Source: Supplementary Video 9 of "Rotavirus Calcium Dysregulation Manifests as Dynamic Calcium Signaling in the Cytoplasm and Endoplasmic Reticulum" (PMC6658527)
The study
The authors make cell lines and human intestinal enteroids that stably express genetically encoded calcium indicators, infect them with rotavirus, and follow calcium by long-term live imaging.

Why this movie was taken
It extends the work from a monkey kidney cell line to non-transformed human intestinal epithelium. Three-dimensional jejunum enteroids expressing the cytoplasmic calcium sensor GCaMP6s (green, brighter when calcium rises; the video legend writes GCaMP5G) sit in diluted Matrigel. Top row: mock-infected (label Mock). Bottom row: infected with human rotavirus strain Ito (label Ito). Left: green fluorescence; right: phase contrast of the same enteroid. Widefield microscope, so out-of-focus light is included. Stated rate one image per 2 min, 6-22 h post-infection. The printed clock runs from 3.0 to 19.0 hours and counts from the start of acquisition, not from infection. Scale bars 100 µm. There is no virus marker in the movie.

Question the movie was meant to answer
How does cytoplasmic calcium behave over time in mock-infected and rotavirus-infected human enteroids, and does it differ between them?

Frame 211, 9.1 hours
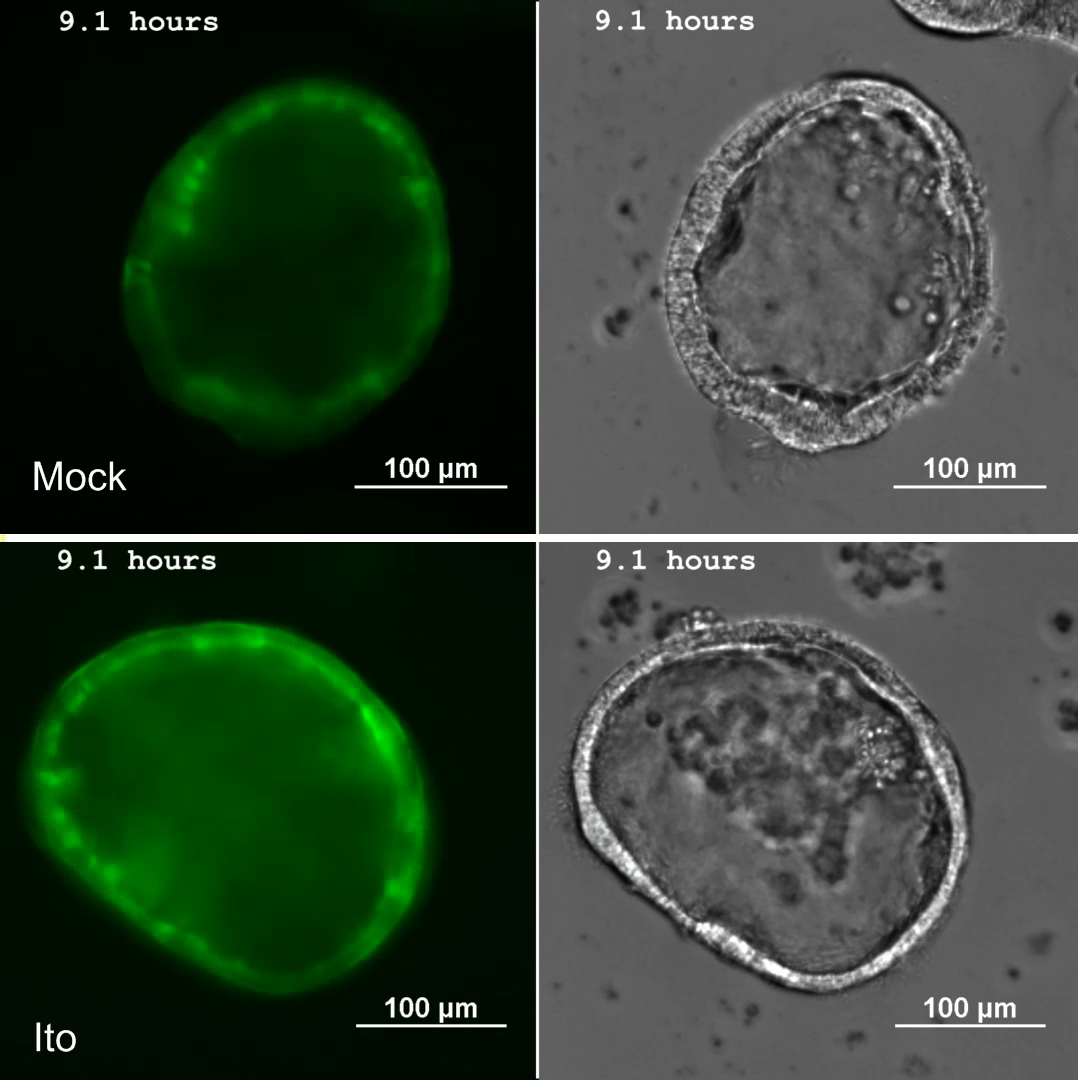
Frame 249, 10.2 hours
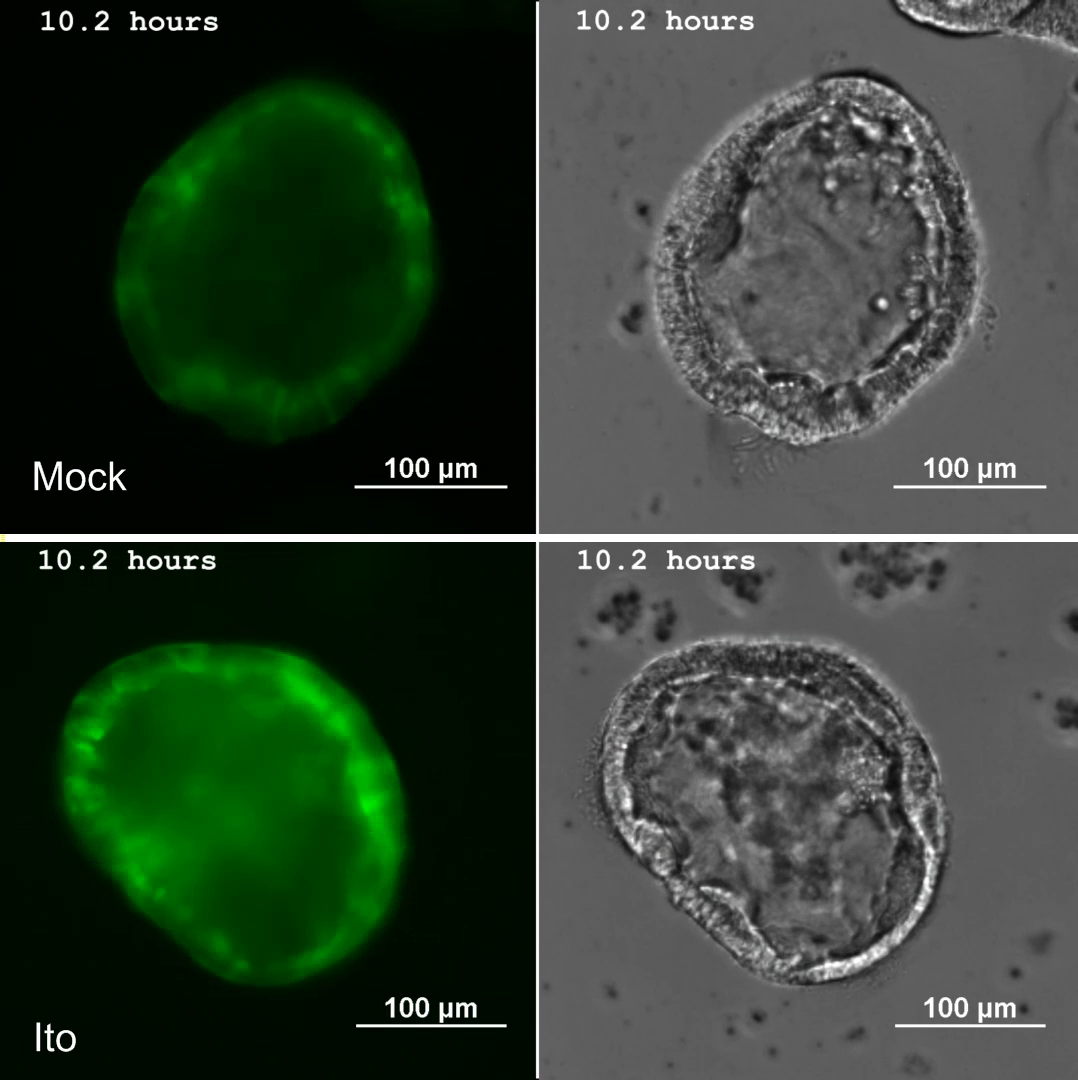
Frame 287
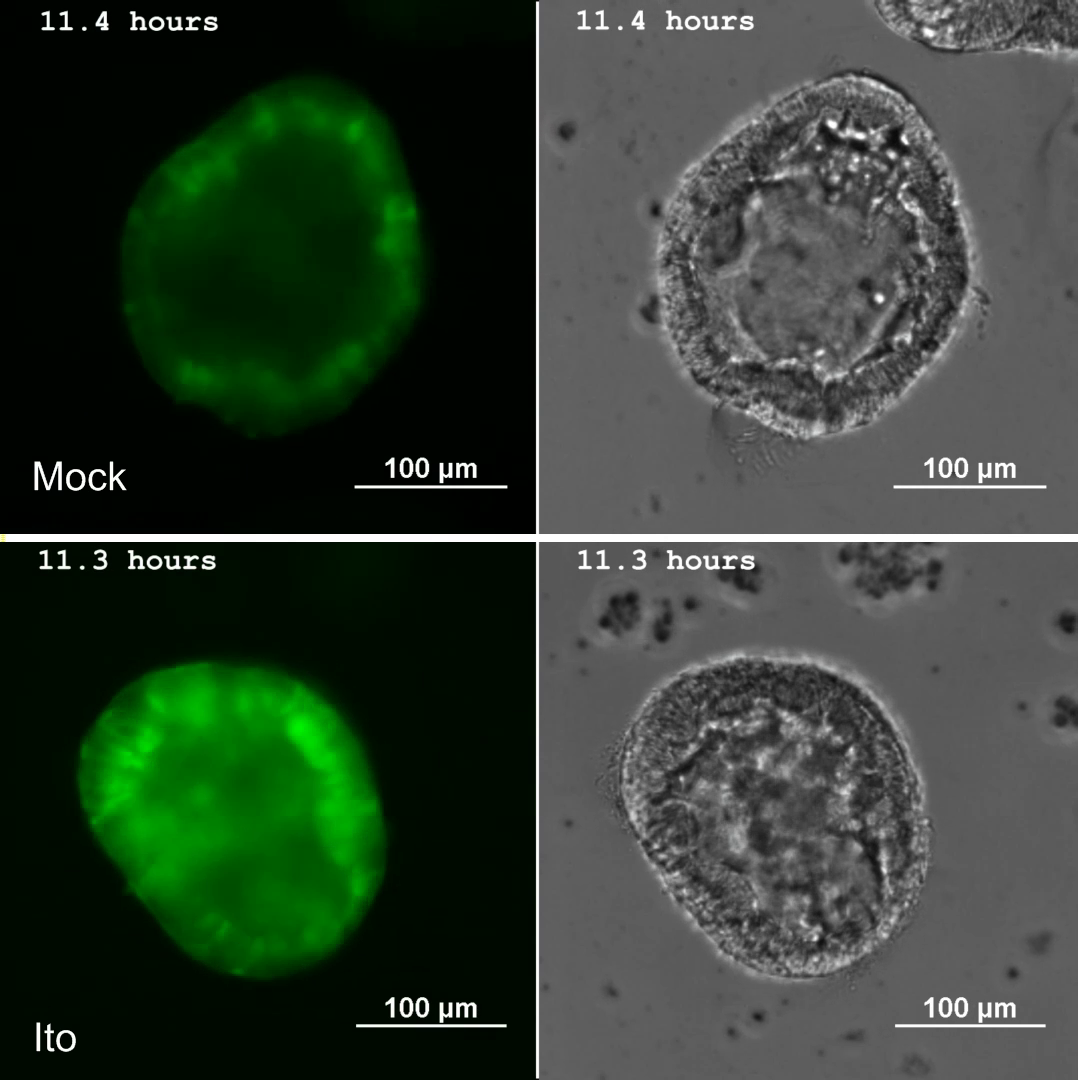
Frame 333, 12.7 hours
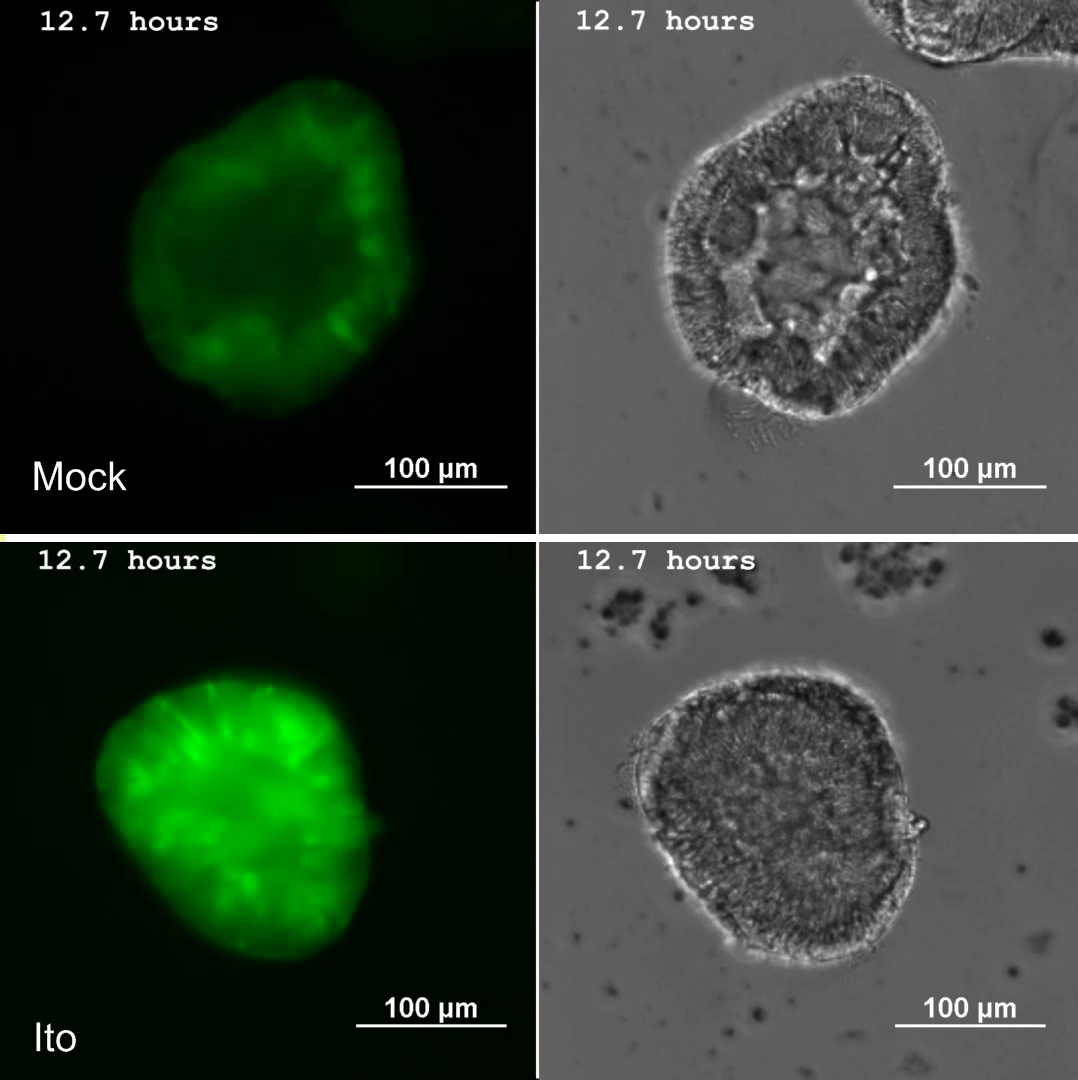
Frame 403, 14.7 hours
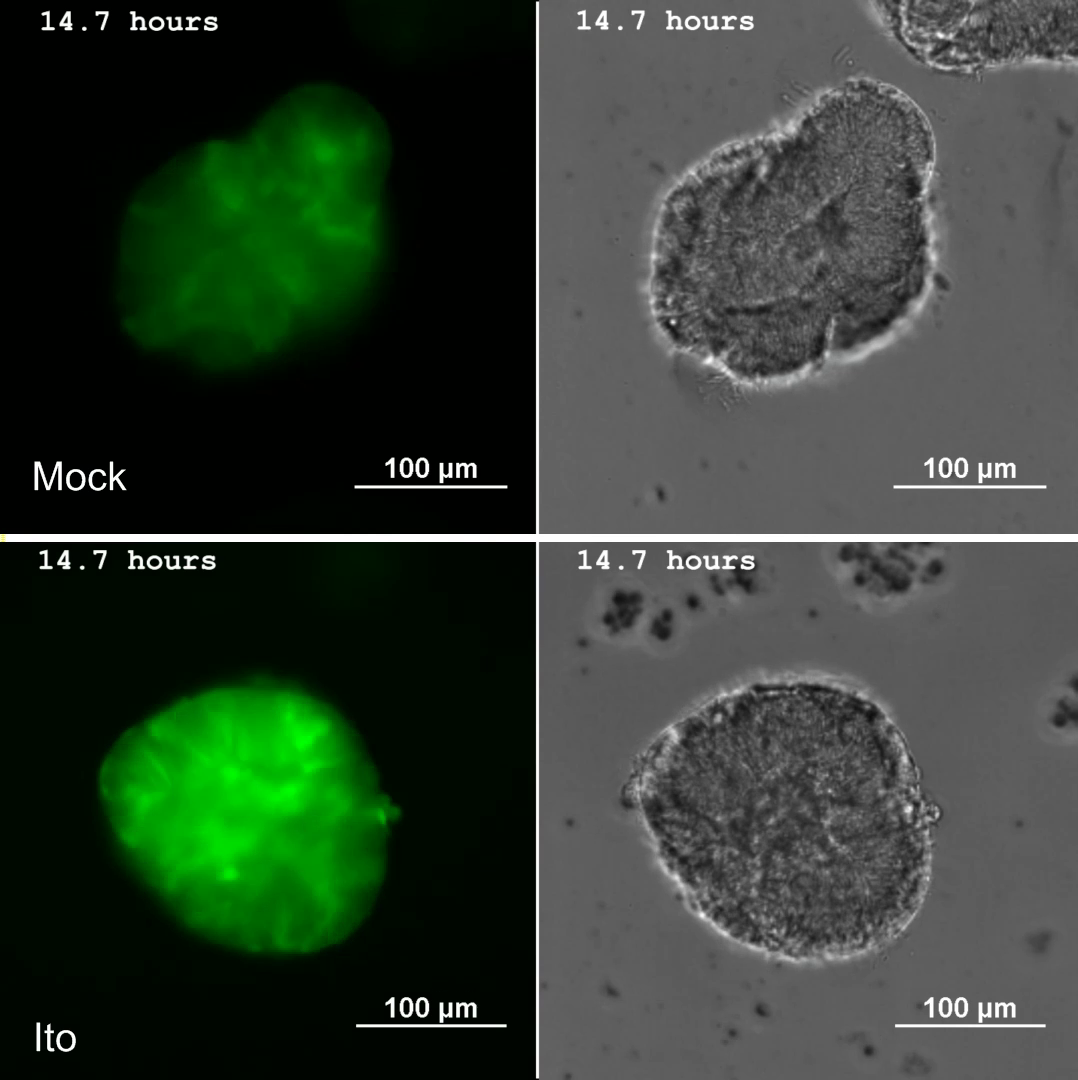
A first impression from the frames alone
Multicellular calcium flares over whole territories occur only in the Ito enteroid. Seen: besides single-cell flashes common to both enteroids, many Ito cells rise together over territories equivalent to about 50-115 µm across, and nearly all territories clear by the next image. The sheets show two saturated examples, the top at frame 486 and a lower-right to central disc at frame 543. The largest mock group is about 40 µm. Phase contrast shows no matching movement, so focus shift or contraction is an unlikely cause. Inference: a signal passes between neighbouring cells, so infection may change the spatial scale of signalling more than the rate of single-cell flashes. Known from other work: ADP acting on P2Y1 carries intercellular waves from infected cells. There is one enteroid per condition and no virus marker.

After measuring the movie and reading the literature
Infected mini-guts flash in large multicellular patches
In one rotavirus-treated mini-gut, patches of tissue many cells wide brightened together for about one image in 29 of 550 images, against none of that strength in one untreated mini-gut, which fits the intercellular calcium waves already known for this virus.

The flares are real, but what they show is already known, and "only in Ito" needs narrowing.

Against the claim: at a low threshold (20% rise) the mock enteroid also has broad rises in 23 of 550 frames, more than the 3 frames of matching dips that noise gives. A mock monolayer in Video 10 makes one burst about 185 µm wide. Large events are therefore not exclusive to infection.

For it: above a 30% rise, the Ito enteroid has territories at least 45 µm wide in 29 of 550 frames and the mock in 0 of 550. The largest is 116 µm across, 41% of the projected tissue. Most last one image. There are none in the first 149 frames and 13 in the last 50. They move around the enteroid: left at frame 484, top at 486, upper right at 542, lower right at 543.

Duplicated frames, movement and illumination do not explain them. Dimming the Ito panel to half leaves 29 frames, and synthetic flares in the mock panel are mostly found (68-98%). The rise follows the fine cell pattern in 19 of 19 scorable flares, though weakly in two and unclearly in one, which speaks for many cells and against one blurred bright cell. Sizes are approximate because of clipping and blur. Small flashes are more numerous in mock, so in this pair the difference lies in the large events.

Video 10 repeats the contrast: 25 of 133 Ito frames against 2 mock frames have patches over about 60 µm, with no dips of that size. In Video 2, two complete bursts in monkey kidney cells surround virus-positive cells and include unstained neighbours.

The best explanation is an intercellular calcium wave sampled too slowly to see its front. In the enteroid the front, messenger and starting cell are untested; there is one enteroid per condition and no virus marker or drug. I found no refractory pattern.

The source paper counts these events as whole-enteroid spikes (Fig. 10; Fig. 11) without measuring their extent in the passages read. The nearest opened paper, PMC11740935, counts Ito-induced waves in monolayers of the same kind of enteroid, and PMC7891116 describes ADP-P2Y1 waves in human enteroids. The 2020 Science paper could not be opened. What is left as new is a set of sizes and times from one 3D enteroid.

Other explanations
1. Independent firing of many cells by chance: about 0.03. For: general activity rises late. Against: discrete territories with quiet surroundings that clear together.
2. One very bright out-of-focus cell making a halo: about 0.05 for most events. For: widefield, clipping, 12 µm edges; the relative rise increases inward in several flares, as a halo also would. Against: the rise follows cell texture in 19 of 19 scorable flares, weakly in 2 and unclearly in 1; monolayer bursts resolve into cells.
3. Exposure, illumination or codec artefact: <0.01. Local, and no change in mock.
4. Contraction or focus shift: <0.02. Phase unchanged.
5. Dim mock sensor hides mock flares: about 0.02. Against: injection and dimming tests. Enteroid-to-enteroid variation is not excluded, as N is 1 and 1.
6. Gap junctions or extracellular NSP4 rather than ADP: not separable here; the commentary favours ADP and reports that anti-NSP4 antibody did not reduce waves.

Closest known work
Nearest opened: PMC11740935 (Sci Adv 2025). Counts intercellular waves in jHIO-GCaMP6s monolayers with mock, Ito and RV1. Same: laboratory line of work, sensor, strain, tissue. Differs: calcium imaging there is in monolayers; virus antigen stained afterwards. PMC7891116 (opened), commentary on Chang-Graham 2020 Science: ADP-P2Y1 waves in MA104 and human jejunal enteroids, with baseline use by human enterocytes. PMC10790754 (passages opened): MA104; neighbours need IP3 receptors. PMC7957961 (the Science paper itself): tried, not available. Left as new: only the territory sizes and their late rise in one intact 3D enteroid.

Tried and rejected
Refractory tissue: short-gap overlap 0.25 versus shuffled 0.32, p=0.26; consecutive flares p=0.75, no support. More small flashes in Ito: came out the other way. Movement, exposure, duplicated frames: rejected. Mock dimness: rejected. Strict absence without infection: rejected. Inward-rising brightness as evidence against a halo: dropped, since a halo also does this; replaced by the texture test. The mock scale bar in a check was misread and corrected in a check. A check returned nothing and was rerun as 40 and 41.

